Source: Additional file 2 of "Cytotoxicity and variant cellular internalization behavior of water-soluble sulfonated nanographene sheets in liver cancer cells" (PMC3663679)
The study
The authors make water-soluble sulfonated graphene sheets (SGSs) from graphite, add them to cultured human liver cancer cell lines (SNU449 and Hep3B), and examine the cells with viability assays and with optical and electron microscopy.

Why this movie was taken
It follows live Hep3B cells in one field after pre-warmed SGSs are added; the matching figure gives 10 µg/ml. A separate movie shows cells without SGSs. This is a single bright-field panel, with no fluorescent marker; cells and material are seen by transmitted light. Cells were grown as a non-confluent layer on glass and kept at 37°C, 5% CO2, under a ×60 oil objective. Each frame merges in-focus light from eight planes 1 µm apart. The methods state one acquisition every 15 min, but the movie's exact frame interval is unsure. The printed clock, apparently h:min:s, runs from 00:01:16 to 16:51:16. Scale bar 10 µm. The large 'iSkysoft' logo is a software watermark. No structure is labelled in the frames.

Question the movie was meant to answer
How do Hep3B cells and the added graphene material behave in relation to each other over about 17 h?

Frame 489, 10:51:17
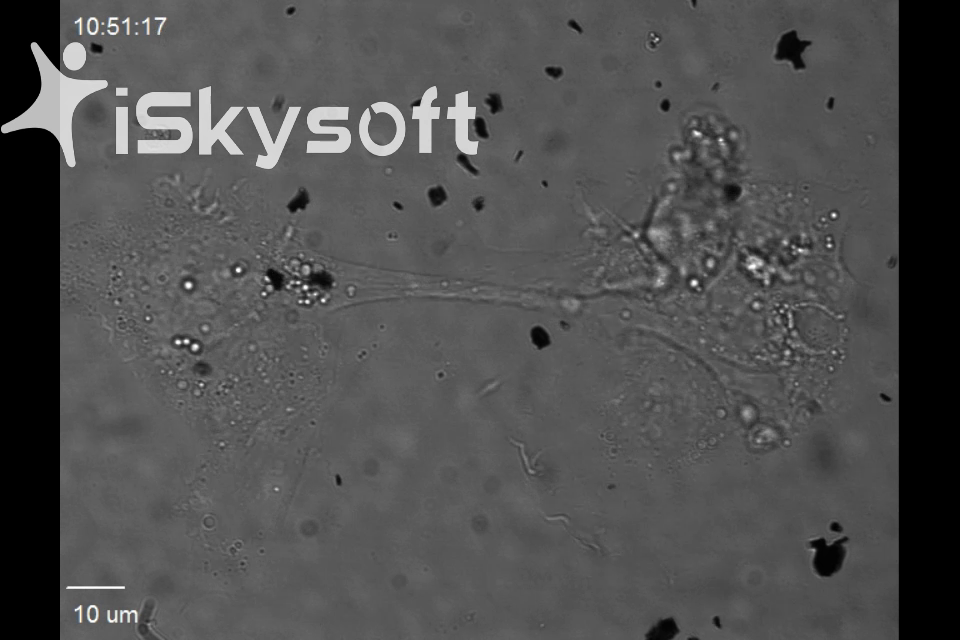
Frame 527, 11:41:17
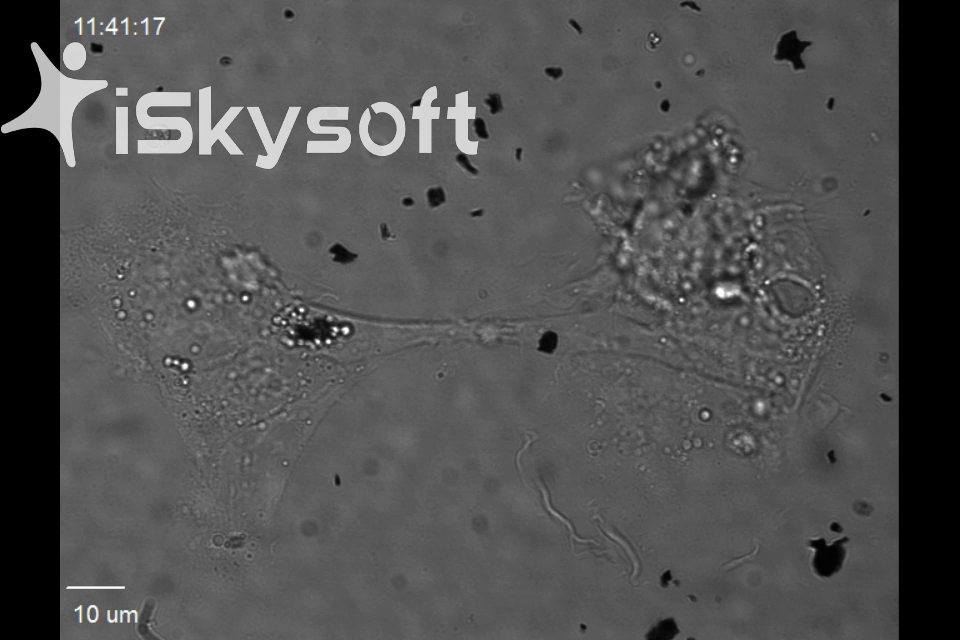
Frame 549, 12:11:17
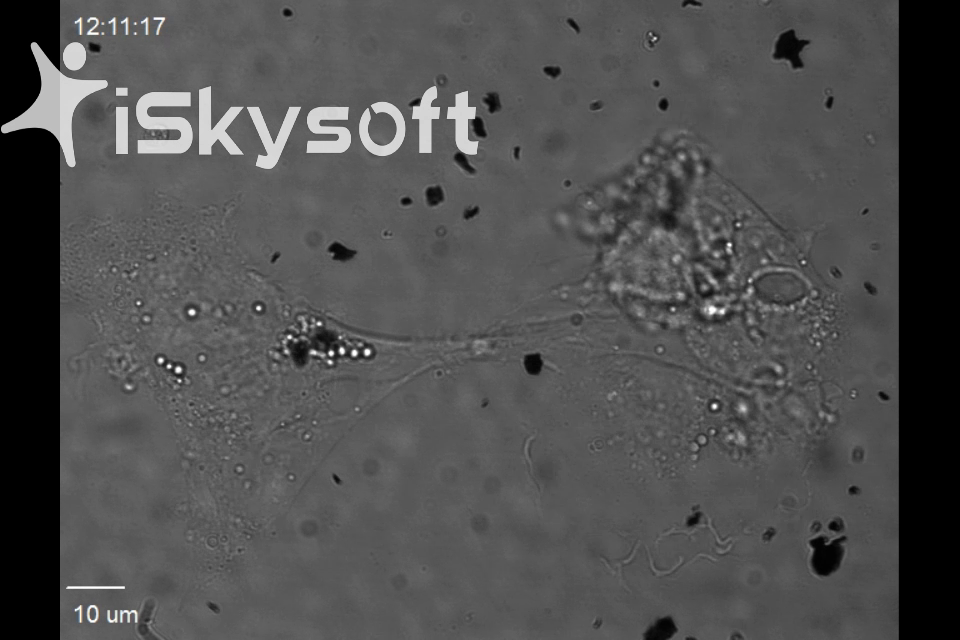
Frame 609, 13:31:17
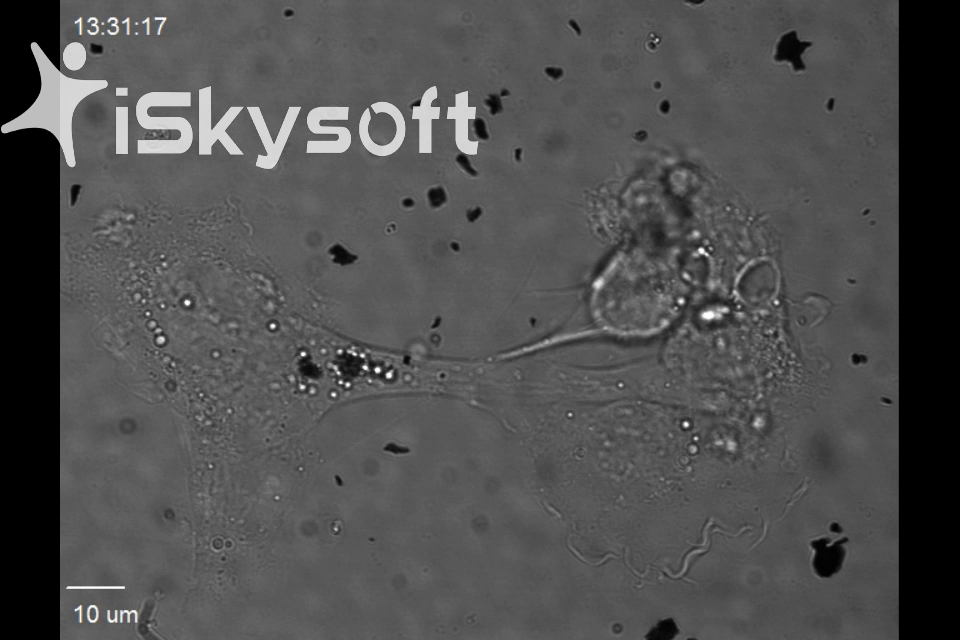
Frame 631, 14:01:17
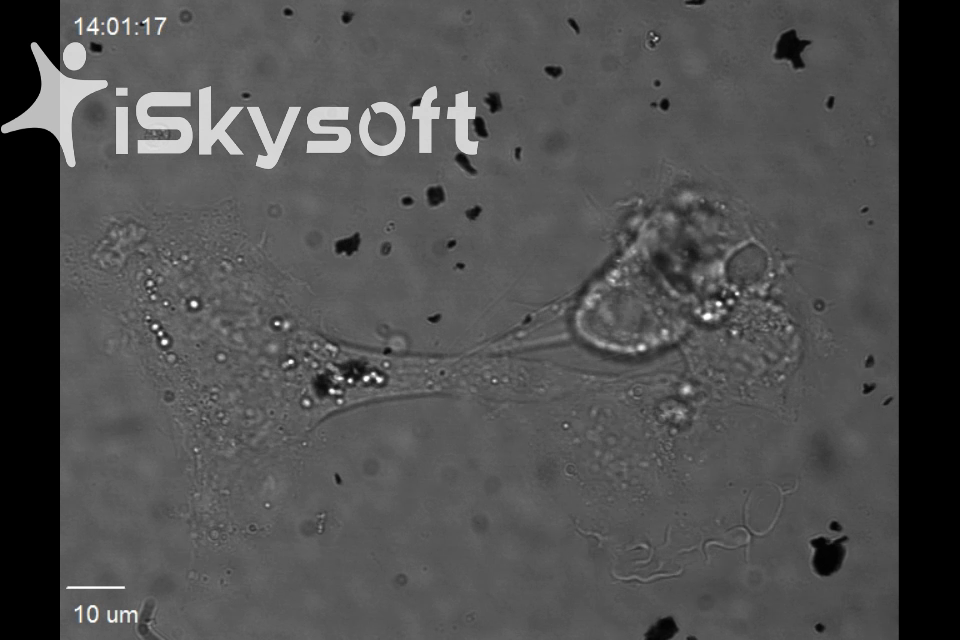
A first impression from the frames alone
A swelling, later a round body, crosses most of the bridge from the right-hand group to the left-hand cell. Frames: an oval swelling near the right-hand base at about 10:31 moves in one direction, pauses near 12:11, becomes a small round body on the bridge edge by 13:21, and lies beside the left-hand cell's carbon and droplets by about 14:51. I estimate roughly 40 µm from the scale bar. Known: membrane bridges in other cell types can carry bulges of cargo, and retracting process tips can also look like moving swellings. Inference: this could be cell-to-cell transfer along a nanotube-like bridge. The speed, well below 1 µm/min, is far slower than typical motor transport, so a retracting process tip or sliding varicosity is at least as likely. The notes followed segments but did not join them into one crossing.

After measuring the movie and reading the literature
Round body rides along a cell process
One pale round body about 3–4 µm wide travels slowly along a process joining two groups of liver cancer cells, but in the later part of the trip its centre lies outside the process, so the movie gives no evidence that cargo passed through a tube into the left cell.

What the movie cannot say comes first. There is one body, one bridge, no label, no separate z planes and no usable control, so the body's origin, the force that moves it and any uptake are untested.

The crossing itself is real. Each acquisition is repeated 7–8 times in the file, so the true interval is 10 minutes. One pale body was linked in 31 of 31 distinct images from 9:51 to 14:51. From 10:31 it moved 46 µm net, with 25 of 26 steps to the left, at 0.18 µm/min. A settled flake stayed within about a pixel apart from one bad reading. The supposed pause is a slowing with one backward step.

Is the body in the bridge? I traced the upper outline on both sides of the body. From 12:01 to 12:51 its centre lay on the cell side in 6 of 6 images, so at that stage it could have been above, below or inside the process. From 13:01 to 14:31 its centre lay outside in 10 of 10, while the outline ran smoothly past. The tracing failed from 14:51 and fitted poorly at 14:41; by eye the body stays outside until 15:31 in 5 of 5 images, reaches the cell's upper corner at 15:41 and is then lost. Entry is never seen. Its last 13 µm match the retraction of the left cell's contents.

The connection is a broad process between groups that started apart, not a thin tube or a division bridge. One droplet seems to move right as the body moves left, which argues weakly against bulk flow.

My preferred account, at about 55%, is a vesicle, bleb or debris attached to the outside of the left cell's process and slowly drawn inward. Three results count against it: the cell-side position before 13:01, which leaves room for a bud or tip swelling of the process (about 27%); a speed some ten times below published surface transport; and edge carbon that did not keep pace with the body. Cargo delivered through the bridge is about 5%.

The source paper follows only carbon particles, and its Figures 4 and 5 and the supplement pages viewed show nothing like this. The control has no comparable bridge. The nearest paper I opened reports cargo on the outer surface of tubes between laryngeal carcinoma cells. What remains new is a single, long, unlabelled Hep3B example. Two-colour membranes with z stacks would show whose body it is and whether it is taken up.

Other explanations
1) Process-tip swelling, or a bleb or bud of the process itself, including one that starts inside and protrudes sideways (0.27). For: at 11:01–12:11 the body lies where the narrow high-contrast part ends, with strands beyond; it crosses from the cell side to outside between 12:01 and 13:01. Against a pure retracting tip: the process continues past it after 12:21. 2) Cargo inside a nanotube-like bridge delivered into the left cell (0.05). For: net crossing; cell-side position in 6 of 6 images 12:01–12:51. Against: outside in 10 of 10 images 13:01–14:31, still outside by eye at 15:31, entry never seen, bridge broad. 3) Bulk leftward flow (0.03). Against: one bright droplet seems to move right, (533,288), (540,300), (564,311), (619,308), frames 463–485, as the body goes left from 10:31 (n = 1, identity across 10 min inferred). 4) Two objects joined (0.05). Against: 31 of 31 images linked; weak links are 10:31–10:41 and 11:41. 5) Midbody remnant on the surface (0.04): groups were separate at the start, so this is not a division bridge; a remnant from elsewhere is not excluded. 6) Drift or frame repeats (0.01): excluded by the fixed flake.

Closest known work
Nearest, PMC4063716 (passages opened): laryngeal carcinoma cells; DIC shows cargo inside tunnelling tubes or along their outer surface (Fig. 7E). Same: cancer cells, unlabelled transmitted light, body on the outside of an intercellular connection. Left as new: only a Hep3B example, n = 1, followed for 5 h, with the change from cell side to outside and final carriage by retraction. PMC2518865 (passages opened): HPV-16 carried outside HeLa protrusions toward the cell body by actin retrograde flow, 2.2 µm/min; differs in 55-nm cargo, about ten times faster, mechanism tested. PMC5299216 (passages opened): surface-bound beads carried inward at a lamellipodium; mechanism tested. Titles/abstracts only: PMC7994562 (midbody remnants), PMC9023195 and PMC9950420 (migrasomes), PMC9806176 (urothelial nanotubes).

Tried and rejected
Transfer through the bridge: not supported, since the body ends outside the outline and entry is not seen. Lipid-like droplet or carbon: rejected on contrast. Pure retracting tip throughout: rejected because the process persists beyond the body after 12:21. My first statement that it was outside for 'at least the second half' was too wide: 10 of 10 measured images 13:01–14:31, but 0 of 6 at 12:01–12:51. Co-transport with edge carbon: spacing varied, no support. Earlier round bleb at 9:01–9:31: could not be linked. First automatic edge finder was unreliable near carbon and before 12:51; the second failed at 11:51 and from 14:51, and fitted poorly at 14:41.

